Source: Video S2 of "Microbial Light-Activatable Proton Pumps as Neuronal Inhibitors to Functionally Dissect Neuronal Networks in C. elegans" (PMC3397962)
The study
The authors express light-driven ion pumps (NpHR, Arch, Mac) in chosen muscles or neurons of C. elegans and test, by behaviour and electrophysiology, what illumination with different colours does.

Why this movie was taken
It tests Mac, an outward proton pump from the fungus Leptosphaeria maculans, in cholinergic motor neurons, which innervate the body muscles. Strain ZX830: lite-1(ce314) with Punc-17::Mac::YFP and the marker Pelt-2::mCherry. Young adults raised with all-trans retinal (the pump's cofactor) crawl freely on agar without food under a stereomicroscope (camera 15 fps). Fluorescence is not what is shown; the view is a grey transmitted-light image. A text card comes first. An overlaid graph plots the worm's velocity (red, mm/min) against time (0–10 s); the green bar at about 5–6 s marks the 1 s whole-field yellow-green pulse (540–580 nm; 0.96 mW/mm² in the caption, 0.52 in the main text). No scale bar is visible.

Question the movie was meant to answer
Does illuminating Mac in cholinergic neurons affect the worm's crawling, and if so how and with what timing relative to the light?

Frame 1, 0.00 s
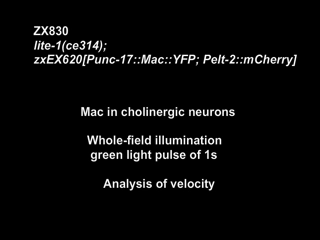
The system is the locomotor circuit of *C. elegans*. Cholinergic motor neurons along the nerve cord release acetylcholine onto body-wall muscle, and they also excite GABA neurons that relax the muscle on the opposite side. Alternating dorsal and ventral contraction, passed along the body, produces the crawling wave, while command interneurons bias it forward or backward.

The unc-17 promoter, from the vesicular acetylcholine transporter gene, should place Mac in these motor neurons and in other cholinergic neurons too. With retinal bound, Mac uses absorbed photons to move protons out of the cell. That outward current should hyperpolarize the neurons, lower acetylcholine release and probably weaken both muscle drive and the wave. Pumping needs continued light, so the timing of any slowing and recovery will be informative. The lite-1 mutation removes a photoreceptor for light avoidance, making an innate escape response a less likely explanation. Pelt-2::mCherry only marks transgenic animals through their intestine. The array is extrachromosomal, so some neurons may lack Mac.

No animal is visible yet: the card gives only the genotype, the 1 s whole-field green pulse and velocity as the readout. The worm's baseline crawling, and therefore its circuit state, cannot yet be judged.

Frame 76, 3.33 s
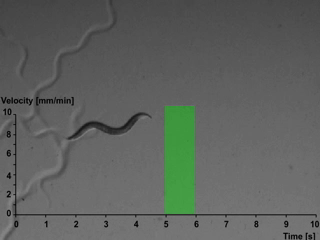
The locomotor circuit has the worm's body muscles in an alternating pattern before any light effect. Successive bends curve to opposite sides along the body, as expected when cholinergic neurons contract muscle on one side while GABA neurons relax the other. Mac's expression and the retinal diet have therefore not abolished patterned muscle drive in the dark.

Wavy grooves in the agar record earlier undulatory crawling, though they cannot all be assigned to this worm. One end of the worm lies at a groove junction, while no groove continues beyond the finely tapered opposite end. The worm may be advancing onto fresh agar or may have recently backed up; one posture cannot settle its direction or speed.

The velocity graph has no trace yet, so its clock is near zero despite the later movie time, and the bar only marks the coming pulse. The baseline is a bent, toned body, against which loss of wave propagation or of muscle tone can be judged.

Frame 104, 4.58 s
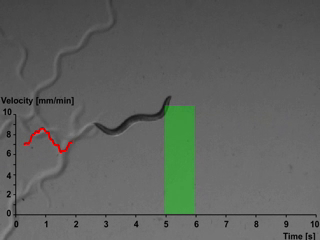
The cholinergic circuit is now sustaining steady directional crawling in the dark. The finely tapered end leads onto unmarked agar, so the worm is advancing that way, settling the direction left open earlier. This is probably forward crawling with the head in front, though the head cannot be identified with certainty.

The leading end swings from one side to the other, starting a new bend, while the older bends stay almost fixed on the agar as the body slides through them. Relative to the body, the wave therefore travels from leading to trailing end. In forward crawling, B-type cholinergic neurons are known to drive this wave, helped by proprioceptive coupling between segments. The trailing end leaves a fresh groove, indicating little slip.

Velocity rises from about 7 to 8.6 mm/min, dips to 6.3 and recovers to about 7.2, probably partly with the undulation phase. The graph clock reads only about 1.9 s, so this is variation before the light; the worm overlapping the bar is not illumination.

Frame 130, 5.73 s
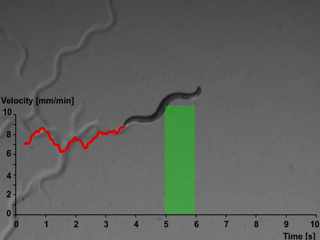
The cholinergic circuit keeps driving forward-type crawling and even speeds up slightly, still without light. The leading end completes a bend to one side and has begun the opposite one after about 1.75 s on the graph clock. Bends take about 2.3 s per cycle to pass a given part of the front body, so the undulation runs at roughly 0.4 Hz and this interval covers about two thirds of a cycle. Each swing leaves a new bend that the following body slides through, while the trailing tip stays in the path already taken.

Muscle excitation and opposite-side relaxation must therefore be switching in order along the body. These repeated leading-end swings, with no reversal, support that end being the head, although both ends look tapered, so taper alone does not identify it.

Velocity peaks near 7.7 mm/min, dips to about 6.6, then climbs to about 8.8. This is probably undulation phase plus modest spontaneous acceleration. At about 3.6 s on the graph clock, the pulse is still more than a second away, so Mac should not yet be pumping. A light effect must exceed this roughly 6–9 mm/min range.

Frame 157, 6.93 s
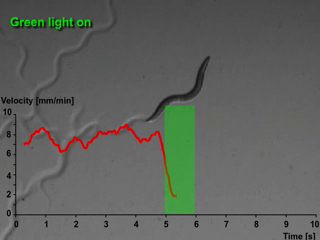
Crawling nearly stops as the light arrives, consistent with Mac silencing the cholinergic neurons. Until then the worm advances normally at about 7–9 mm/min; once the light is on, velocity plunges from about 8 to below 2 mm/min by 5.3 s on the graph clock, far outside its dark range. The trace starts falling about 0.2 s before the bar, probably because velocity is averaged over neighbouring frames: the body itself keeps sliding at full pace until the light comes on, then is almost still within about 0.2 s.

The light catches the leading end just as its tip starts a new bend. That bend straightens out instead of growing, while the bends farther back stop travelling and keep their curvature. Proton export probably hyperpolarizes the motor neurons within milliseconds, cutting acetylcholine release so that muscle excitation no longer switches along the body; the promoter also covers head motor neurons (PMC5780042), which could explain the straight front end. Held bends do not prove muscle tone, since agar friction could keep this shape. When Mac is placed in the muscles themselves, in another recording of this study, light likewise straightens the head but leaves the body bends. No reversal appears, which argues against escape, but a light-only control is not shown here.

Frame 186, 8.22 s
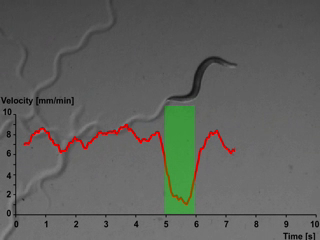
The cholinergic circuit regains its drive as soon as the light ends, so Mac's block is brief and reversible. Under light the wave stays frozen. The front end remains nearly straight, the bend behind it opens only slightly, and the body creeps forward at about 1 mm/min, matching the trace minimum; this slow creep could be passive relaxation rather than wave-driven crawling. Velocity then climbs to about 6.5 within roughly 0.2 s of light-off and peaks near 8.4 at 6.7 s, back in the dark range. The trace rises before the bar ends, mirroring the early fall, but the body does not resume sliding until about the end of the light, which supports temporal averaging rather than recovery under light.

The leading end curls to the same side as the bend that the light cut short, as if the circuit picks up its interrupted cycle. The body follows and the trailing tip slides along its own groove, without a reversal, further weakening an escape explanation. Proton pumping probably stops within milliseconds in the dark, letting leak and synaptic input depolarize the neurons and restore acetylcholine release. Such quick recovery argues against lasting damage or depletion. The later dip to about 6 mm/min resembles the pre-light variation.

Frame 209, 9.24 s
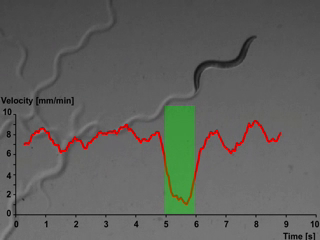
The cholinergic circuit now sustains normal forward-type crawling, about 2.8 s after the light on the graph clock, so the recovery is not just a brief burst. The leading end curls to one side to form a new bend, then its tip begins turning back. The body slides through the bends already made, and the trailing tip rounds an older bend in its own groove. Excitation and opposite-side relaxation therefore alternate again along the whole body, with no reversal.

Velocity climbs from about 6.3 to 9.3 mm/min at 8.0 s, dips to about 7.3, then turns up to about 8.2. The peak barely exceeds the pre-light maximum of about 9, so it is weak evidence for rebound excitation; undulation phase and spontaneous variation probably explain it. Mac-driven proton export could also have shifted pH in or around the neurons, but any residual change does not visibly impair crawling. In this animal, the clear slowing is confined to about the pulse itself.

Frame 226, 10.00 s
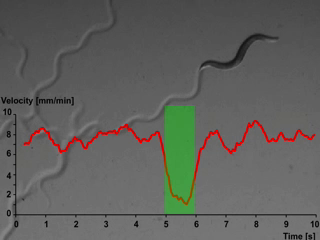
The cholinergic circuit keeps crawling steady for about 4 s after light-off on the graph clock. The leading end swings to the opposite side and lays down a new bend, and its tip then begins to turn back. The trailing end rounds the older bend and is drawn along the groove, so the wave still travels from front to rear without a reversal. Velocity stays between about 7.3 and 8.4 mm/min and ends near 8, well within the dark range, which gives no sign of lasting rebound or impairment.

Over the whole record, drive fails only around the pulse, as expected if proton export hyperpolarizes the neurons only while Mac absorbs light. The remaining 1 mm/min at the minimum was a real slow creep of the body, so silencing may have been incomplete, or the bends may have relaxed passively. Because the promoter also covers cholinergic interneurons, motor neurons may not be the only site of the block. One animal without a retinal-free control supports but cannot prove that Mac causes it.

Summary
Cholinergic motor neurons excite body-wall muscle and, through GABA neurons, relax the opposite side; passing this alternation along the body produces crawling. Times below are on the graph clock, which runs about 1.5 times faster than the movie clock.

In the dark (about 0.3–4.7 s), this circuit drives steady forward-type crawling at roughly 6–9 mm/min and about 0.4 Hz. The leading end makes new bends and the body slides through them. With light at 5–6 s, the body stops within about 0.2 s; velocity falls below 2 mm/min by 5.3 s and to about 1 mm/min near 5.7 s. A bend just starting at the leading end straightens out, while the bends farther back are held. Mac probably exports protons, hyperpolarizes the neurons and cuts acetylcholine release, so new bends fail and the wave stops propagating.

Velocity returns to about 6.5 mm/min within 0.2 s of light-off and peaks near 8.4 at 6.7 s. The leading end curls to the side of the bend that was cut short, and crawling continues in the same direction at about 6–9 mm/min until 10 s. The pumping therefore leaves no visible lasting impairment.

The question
Yes: illuminating Mac in cholinergic neurons coincides with a near-complete, reversible halt to crawling, confined to about the pulse. Velocity drops by more than 80%, far outside its dark variation (4.58 s frame). The 6.93 s frame shows the fall and the stalled worm; the 8.22 s frame shows the minimum and recovery; the 10.00 s frame shows sustained crawling.

The movie answers clearly for behaviour in this animal, but only partly for cause. The plotted velocity falls before light-on and rises before light-off, probably through smoothing. The body itself stops within about 0.2 s after light-on and moves again within about 0.2 s of light-off. Hyperpolarization is not measured, and no retinal-free or non-transgenic control appears. In other work with the similar pump Arch, green light stopped worms only when they had been raised with retinal (PMC3357435). The lite-1 background and absence of reversal argue against escape. When the nociceptor ASH is activated in another recording of this study, the worm instead backs up at once.

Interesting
1. The front end straightens while the rest of the worm keeps its bends. Muscles could retain tone, as when the stop neuron RIS freezes posture (PMC6736843), or relaxed muscles could be held in shape by cuticle, internal pressure and agar. The second is plausible because, in this study's recording with Mac in muscle, light straightens the head and lengthens the body by about 3–4% yet leaves the body bends. The posture is clear, its cause unknown. Measuring body length at higher magnification and muscle calcium during longer pulses, and repeating in liquid, would separate these.

2. The worm resumes in the same direction, and its leading end remakes the bend that the light interrupted. The circuit may retain its forward state and its phase, or proprioception of the held bends may restart the wave. Confidence is moderate for direction and low for phase, from one pulse. Pulses at different undulation phases in many animals, with calcium imaging of command interneurons, would test this.

3. Velocity never reaches zero: the body really creeps at about 1 mm/min under light while the bend behind the front end opens slightly. The creep could be passive relaxation of bends, or silencing could be incomplete, for instance because some neurons lack the extrachromosomal array. Confidence is low on which. An integrated transgene, graded light and recordings of muscle postsynaptic currents would distinguish these.

